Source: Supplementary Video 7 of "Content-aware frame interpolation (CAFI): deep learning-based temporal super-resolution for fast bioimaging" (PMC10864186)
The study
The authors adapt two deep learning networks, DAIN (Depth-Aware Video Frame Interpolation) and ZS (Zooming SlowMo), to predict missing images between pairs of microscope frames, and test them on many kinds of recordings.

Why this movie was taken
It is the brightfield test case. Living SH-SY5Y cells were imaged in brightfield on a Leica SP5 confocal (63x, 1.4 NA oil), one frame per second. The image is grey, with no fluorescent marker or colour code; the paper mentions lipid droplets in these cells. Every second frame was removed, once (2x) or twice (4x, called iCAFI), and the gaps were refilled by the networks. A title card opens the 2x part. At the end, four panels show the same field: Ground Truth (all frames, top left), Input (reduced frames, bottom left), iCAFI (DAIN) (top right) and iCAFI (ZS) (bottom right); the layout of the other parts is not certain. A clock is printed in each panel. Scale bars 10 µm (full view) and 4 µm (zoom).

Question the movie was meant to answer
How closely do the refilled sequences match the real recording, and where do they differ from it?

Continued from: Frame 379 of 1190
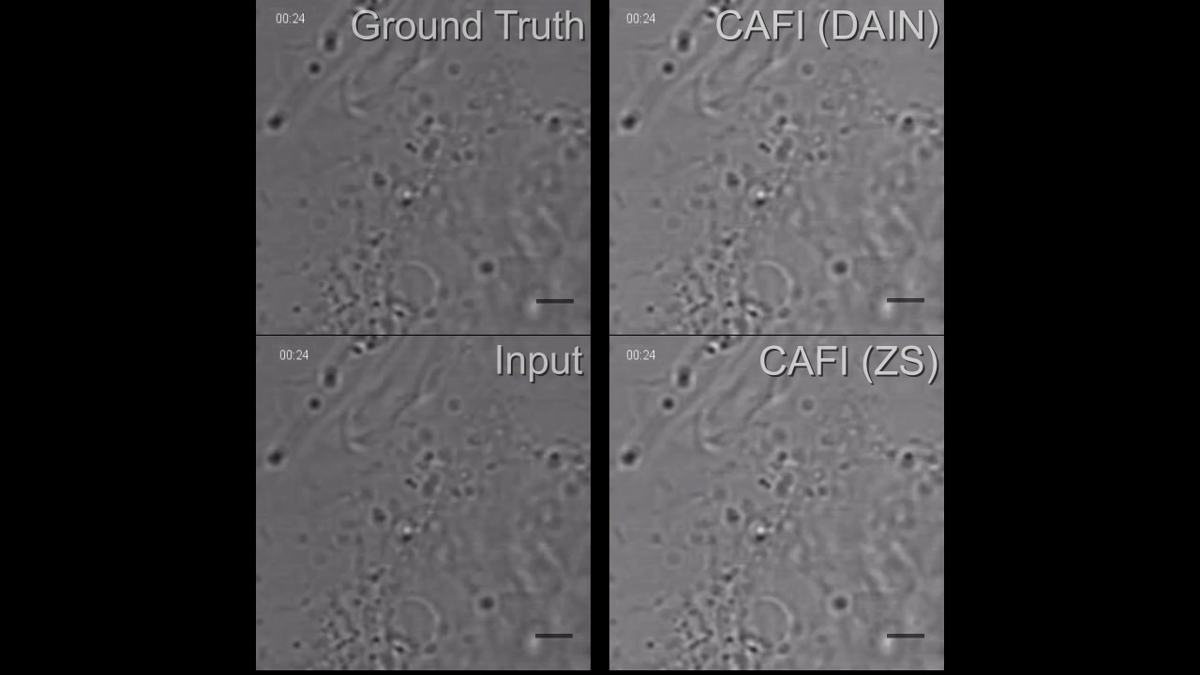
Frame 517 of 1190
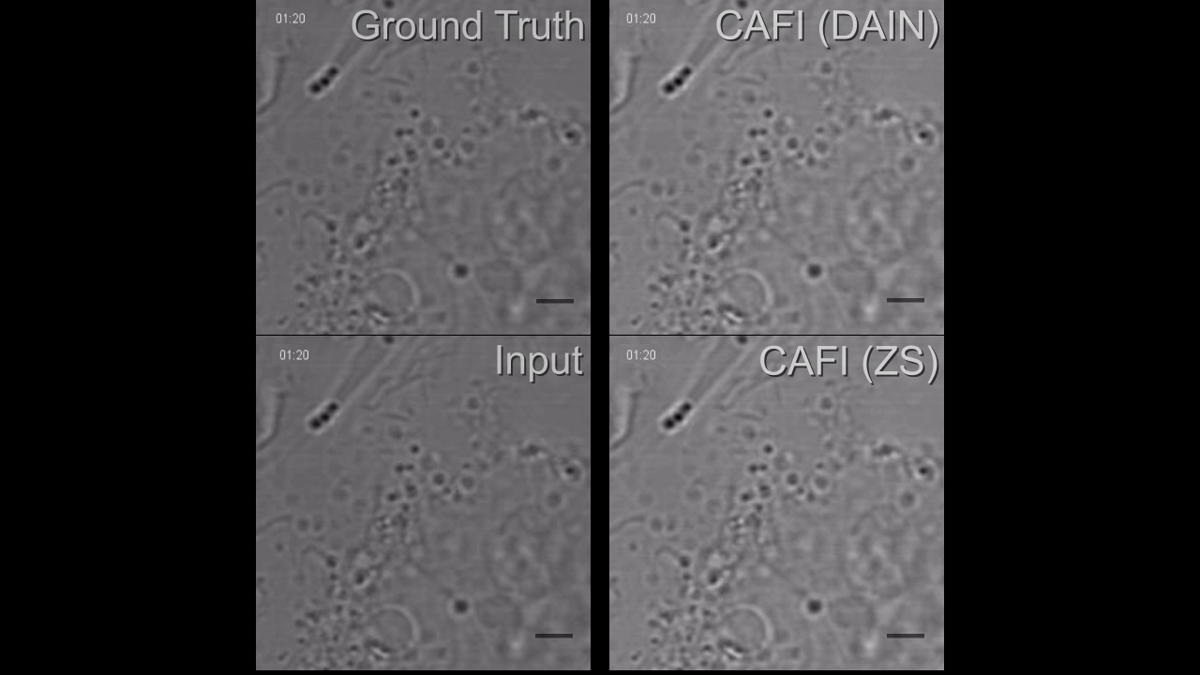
The slender process brings in its end while its cargo moves both ways. Over these 56 s the leading granule retreats about 5.5 µm at a nearly constant 0.1 µm/s, slightly faster near the end, as expected if adhesion yields gradually under tension. The middle granule's early outward step does not continue: the upper granule catches up with it by about 32 s, and both are carried back with the shaft. Then two touching granules run outward between 46 and 52 s and join the leading one, and another covers about 2.4 µm between 54 and 56 s, faster than 1 µm/s. Such runs against the withdrawal favour microtubule motors, and they build the tight row inside the rounded end. The strand beyond the cargo has been left to one side by 80 s, as a retraction fibre would be.

In the central cell, the ring-shaped body, its dark neighbour and the nearby crowd shift together by nearly 3 µm toward the process. Objects on the dish do not move in the full view, so this is bulk cytoplasmic movement rather than stage drift.

At 54 s, before the last granule runs, DAIN draws it as two faint copies and ZS nearly loses it. At 80 s, probably a retained frame, network agreement tests little.

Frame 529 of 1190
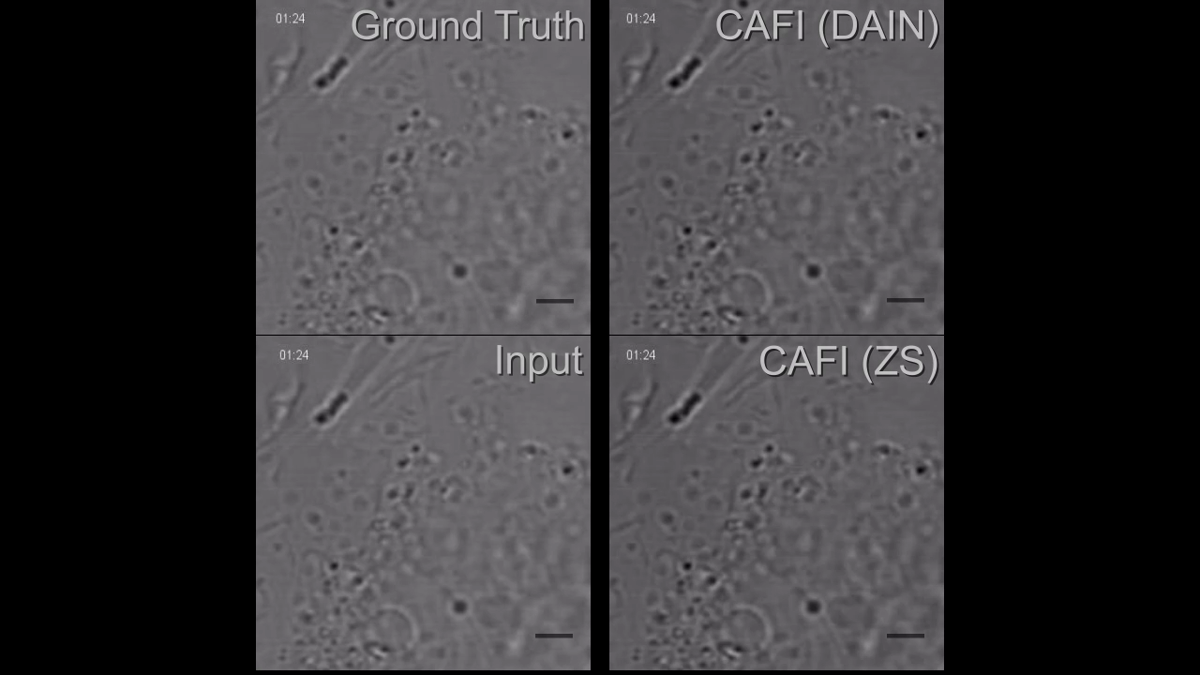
The slender process keeps drawing its granule row toward the base. In four seconds the leading granule moves about 0.7 µm and the rear of the row about 1.4 µm, so the row stretches and its members stay in contact. This pace fits continued contraction, and the uneven shift suggests that the cargo is loosely packed rather than locked together; granules sliding or turning past each other could look the same. The loose thread nearby bends again and forms its knob, as in the full view.

In the central cell, the ring-shaped body and dark neighbour hold still, so stage drift is negligible here. Two smaller bright-centred bodies are replaced by a compact cluster, while another granule darkens. Rapid local rearrangement, tilting or vertical movement could do this; droplet fusion or loss cannot be inferred. At 82 s both networks give the process a plausible position, but DAIN renders these changing bodies faintly, as expected when matching them across the gap is ambiguous. At 84 s, probably a retained frame, agreement tests little.

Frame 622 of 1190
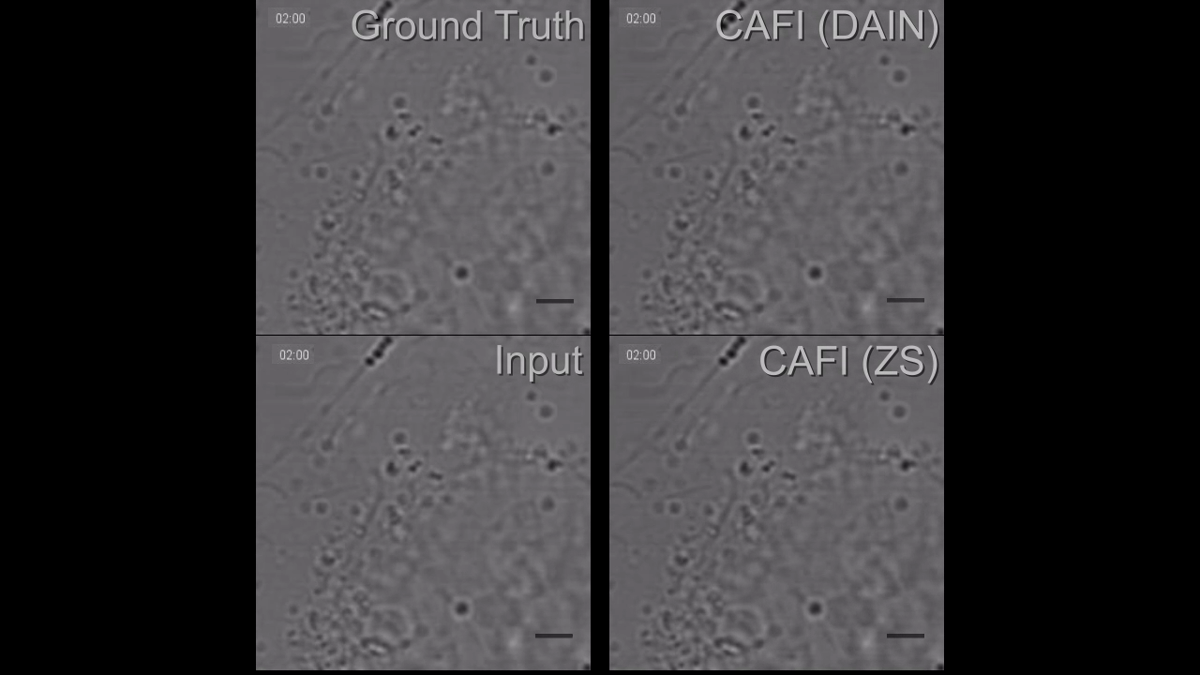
The slender process keeps shortening, apparently pulled in as a unit with its cargo. Its leading granule travels about 8 µm toward the base in 36 s, nearly steady at first (0.15 to 0.2 µm/s), then nearer 0.3 µm/s over the last 12 s, as if resisting adhesions were giving way under actomyosin tension. The packed row opens into a straight string of separate beads, so the granules are neighbours rather than fused. A faint strand bearing a small round body stays on the vacated path, probably a retraction fibre with a membrane swelling. The loose thread no longer stands apart from the fibres on that path.

In the central cell, the ring-shaped body and dark neighbour barely move, while the small granules above them regroup too quickly to trace individually; local motor steps, jiggling and focus changes could all contribute.

At 90 s, both networks place the process well but soften these granules. At 120 s, probably a retained frame, agreement tests little.

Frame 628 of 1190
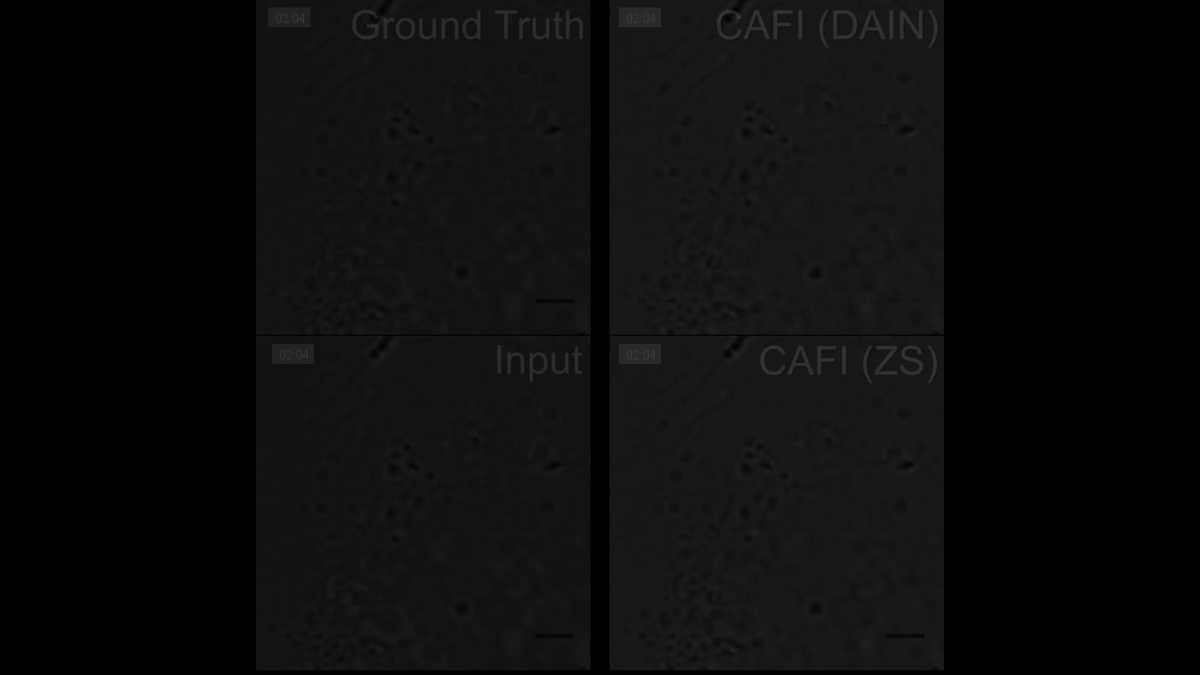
The process is still shortening: its leading granule moves about 0.9 µm toward the base between 120 and 124 s, near 0.2 µm/s, with its granule row intact, as steady contraction would produce. On the vacated path, the strand beside the process becomes wavy and ends short of two small round bodies, as a retraction fibre losing tension and breaking into beads might, although focal drift could hide a thin connection.

In the central cell, the short, paired granules become a group of rounder ones, and three dark, round bodies stand out just below. They appear before the view dims, so fading is not the cause. Rotation, vertical movement or a slight focus change is likelier than new droplets forming, while the isolated dark granule stays put.

At 122 s the recording still shows short pairs and already shows the two round bodies beside the strand. Both networks soften the pairs and largely miss the bodies, as expected when the flanking frames show different shapes. The 124 s agreement tests little.

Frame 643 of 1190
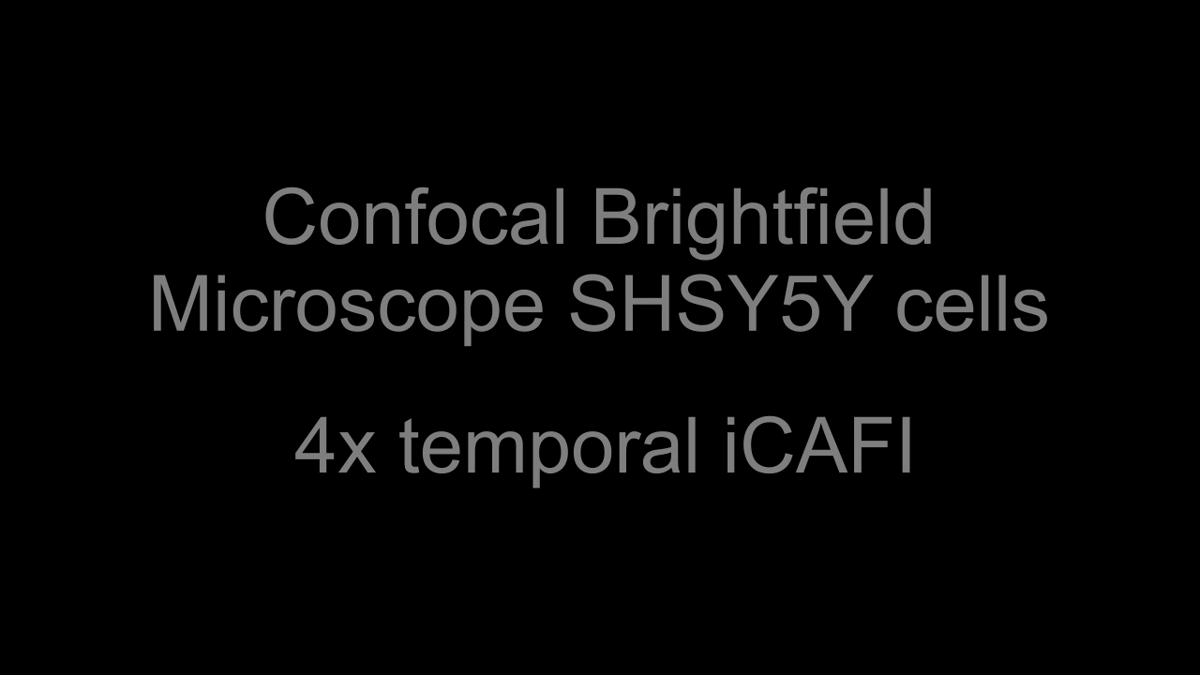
The SH-SY5Y cells are out of view behind the title card for the fourfold test, so this interval says nothing new about the withdrawing process or its cargo.

The twofold sequence does suggest what should be hardest next. If single-second frames are now thinned fourfold, the gaps would again be four seconds, as the clock showed for the twofold part, with three missing images to fill in each. Contraction at 0.2 µm/s would move the process end only about 0.8 µm per gap, which should be traceable. A granule stepping at about 0.5 µm/s could travel 2 µm in that time, and the fastest runs farther, enough to be confused with a neighbour, or it could pause and reverse unseen. The loose thread and the regrouping granules of the central cell have no steady course to infer. Because iCAFI refills in repeated rounds, an early misplacement could also carry into later frames. These are expectations, not yet observations.

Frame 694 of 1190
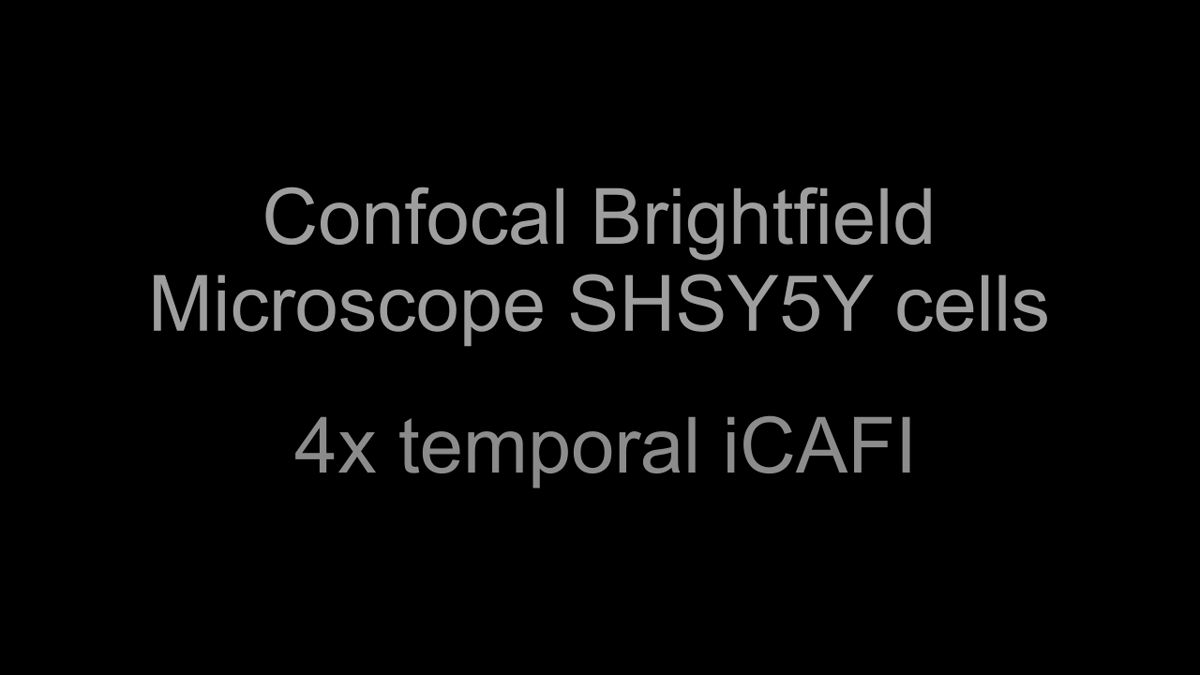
The SH-SY5Y cells are still hidden behind the fourfold title card, which is now fading, so this interval adds no evidence about the withdrawing process, its cargo or the central cell's organelles. No experimental time passes for the cells while the card is up.

If the next part replays the same recording, as the twofold close-up did, the slender process should appear at its full early length with its granules spread out. That would be a reset of the clock rather than regrowth, and the cell biology in the real recording should match what was already described. Any new difference in how granules move or look in the refilled panels would then come from the longer gaps, not from the cells. The middle granule's outward run is probably the most telling test, because its motor-like steps are followed by joining a crowded row of similar neighbours.

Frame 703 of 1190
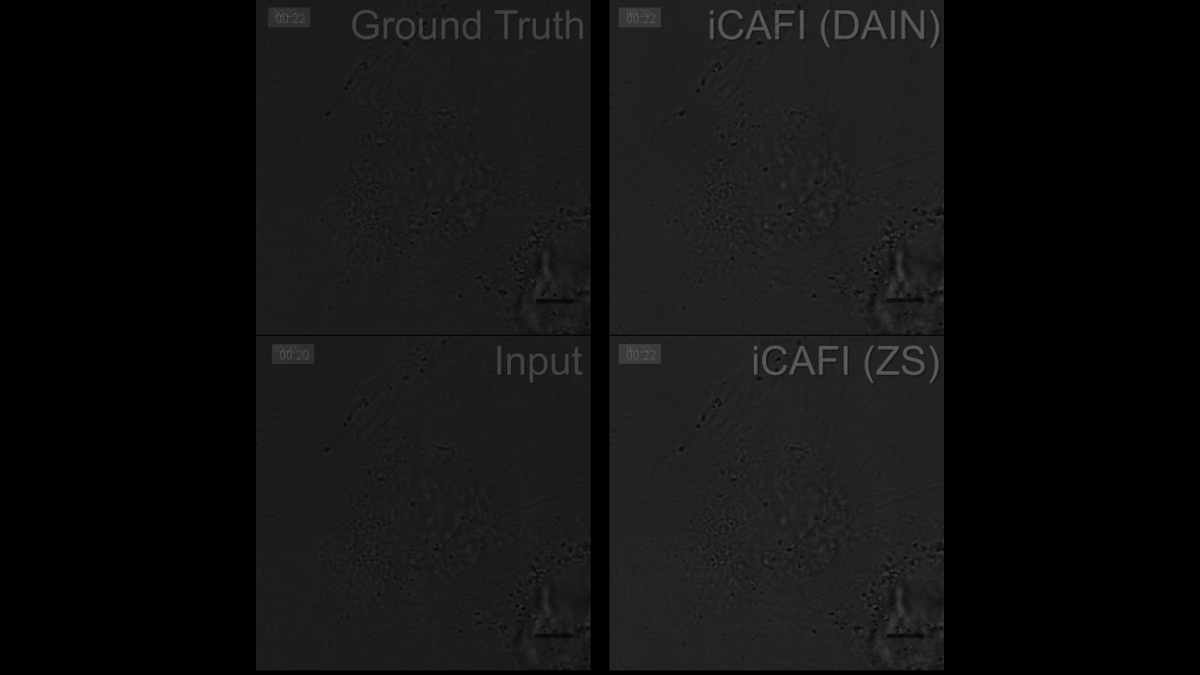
The SH-SY5Y cells return at their starting state: the slender process is long again, with its cargo spread out in single file, and the central cell's organelles crowd around the presumed nucleus as before. The recording reads 22 s and Input 20 s, so this is the expected replay and not regrowth.

The curved strand beyond the leading granule is back too, clearest in the ZS panel. The cell's real edge therefore probably lies ahead of that granule, in a thin distal process or a retraction fibre left by earlier withdrawal, and positions measured from the leading granule follow the cargo-filled part rather than the true tip.

At 22 s both networks place the leading granule close to its recorded position and keep the central cell's layout, as expected for slow movement soon after a retained frame. The view is still fading in, so the middle granule's motor-like step and the smallest organelles cannot yet be compared. The gap length also remains unconfirmed until Input advances.

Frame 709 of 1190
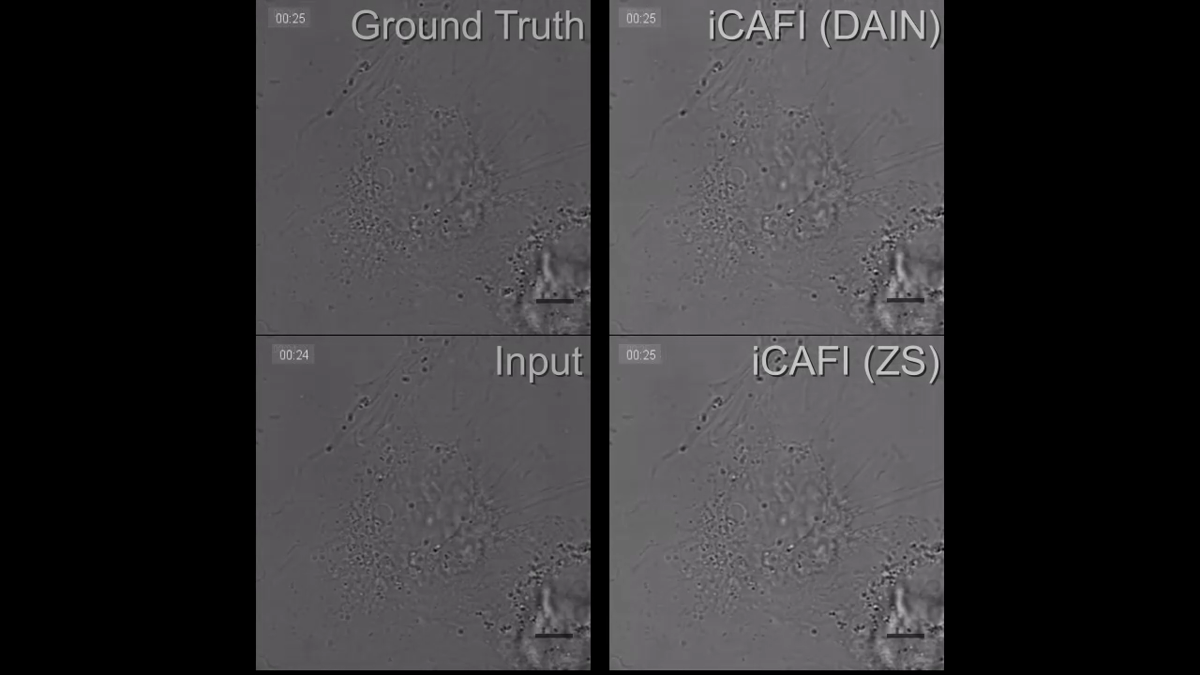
The slender process continues its slow withdrawal while carrying cargo outward. Its leading granule creeps roughly half a micrometre toward the base in three seconds, close to the measurement limit, while the middle granule shifts about 1 µm toward it and the upper granule stays put. Opposite movements again favour motor-driven transport over contraction of the whole shaft. The strand beyond the leading granule is clear in the recording, so it is a real cell structure, either a thin distal process or a retraction fibre. The central cell's ring-shaped body and isolated dark granule hold still, probably tethered or caged.

Input jumps from 20 to 24 s while the recording advances by single seconds, so fourfold gaps are four seconds, the same as in the twofold part. The middle granule would cover only about 2 µm per gap at 0.5 µm/s. At 25 s both networks keep the process cargo near its recorded position, but this is only one second after a probably retained frame; the mid-gap test comes at 26 s.

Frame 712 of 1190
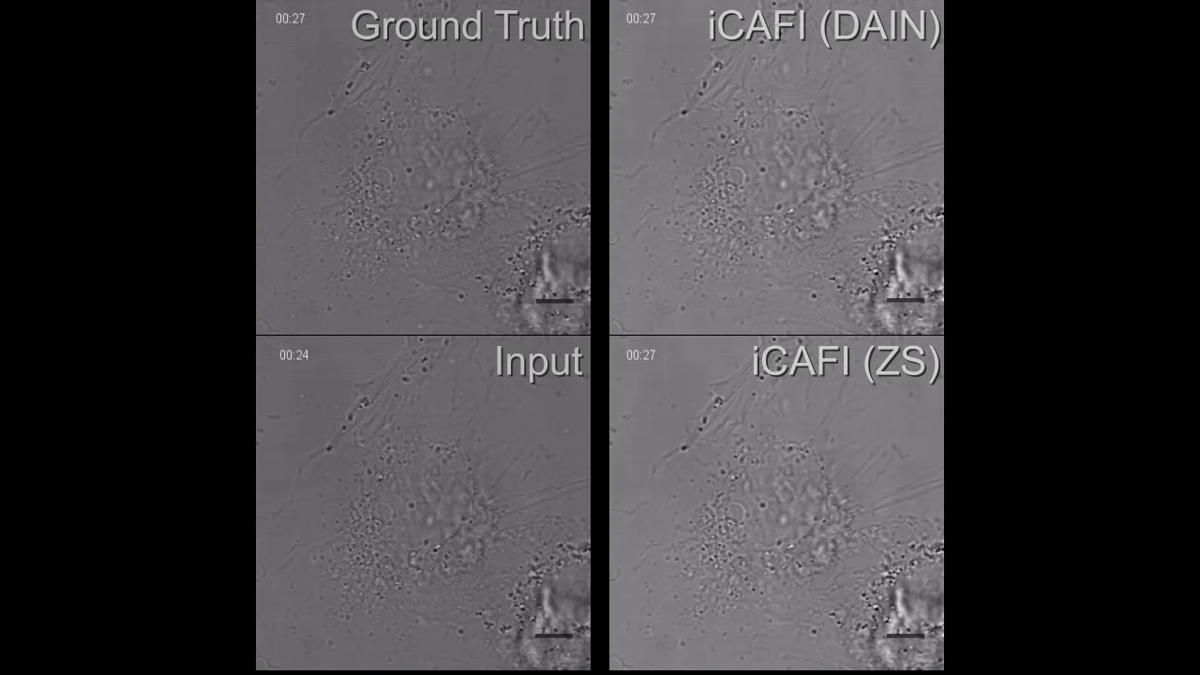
The slender process nearly holds its length over these two seconds, its leading granule moving less than half a micrometre, but it puts out new side structures. A short thread, some 4 µm long by 27 s, appears beside the leading granule. It could be a filopodium, or a retraction fibre exposed as the edge pulls in. The tapering strand ahead of that granule stands out as one continuous, gently hooked extension about 11 µm long. This favours a distal part too narrow to hold the cargo, or a retraction fibre, over a loose fragment. The middle granule drifts by roughly half a micrometre, mainly across the shaft, so its outward step is not continuing.

In the central cell, the bright granule just below the presumed nucleus stands out until about 26 s and has dimmed by 27 s. The view is not losing contrast, so a small vertical move or tilt of the droplet is likely.

At 27 s, three seconds after Input's last image, both networks keep the process cargo and strand in place but leave faint traces of the bright granule, as blending before-and-after images would.

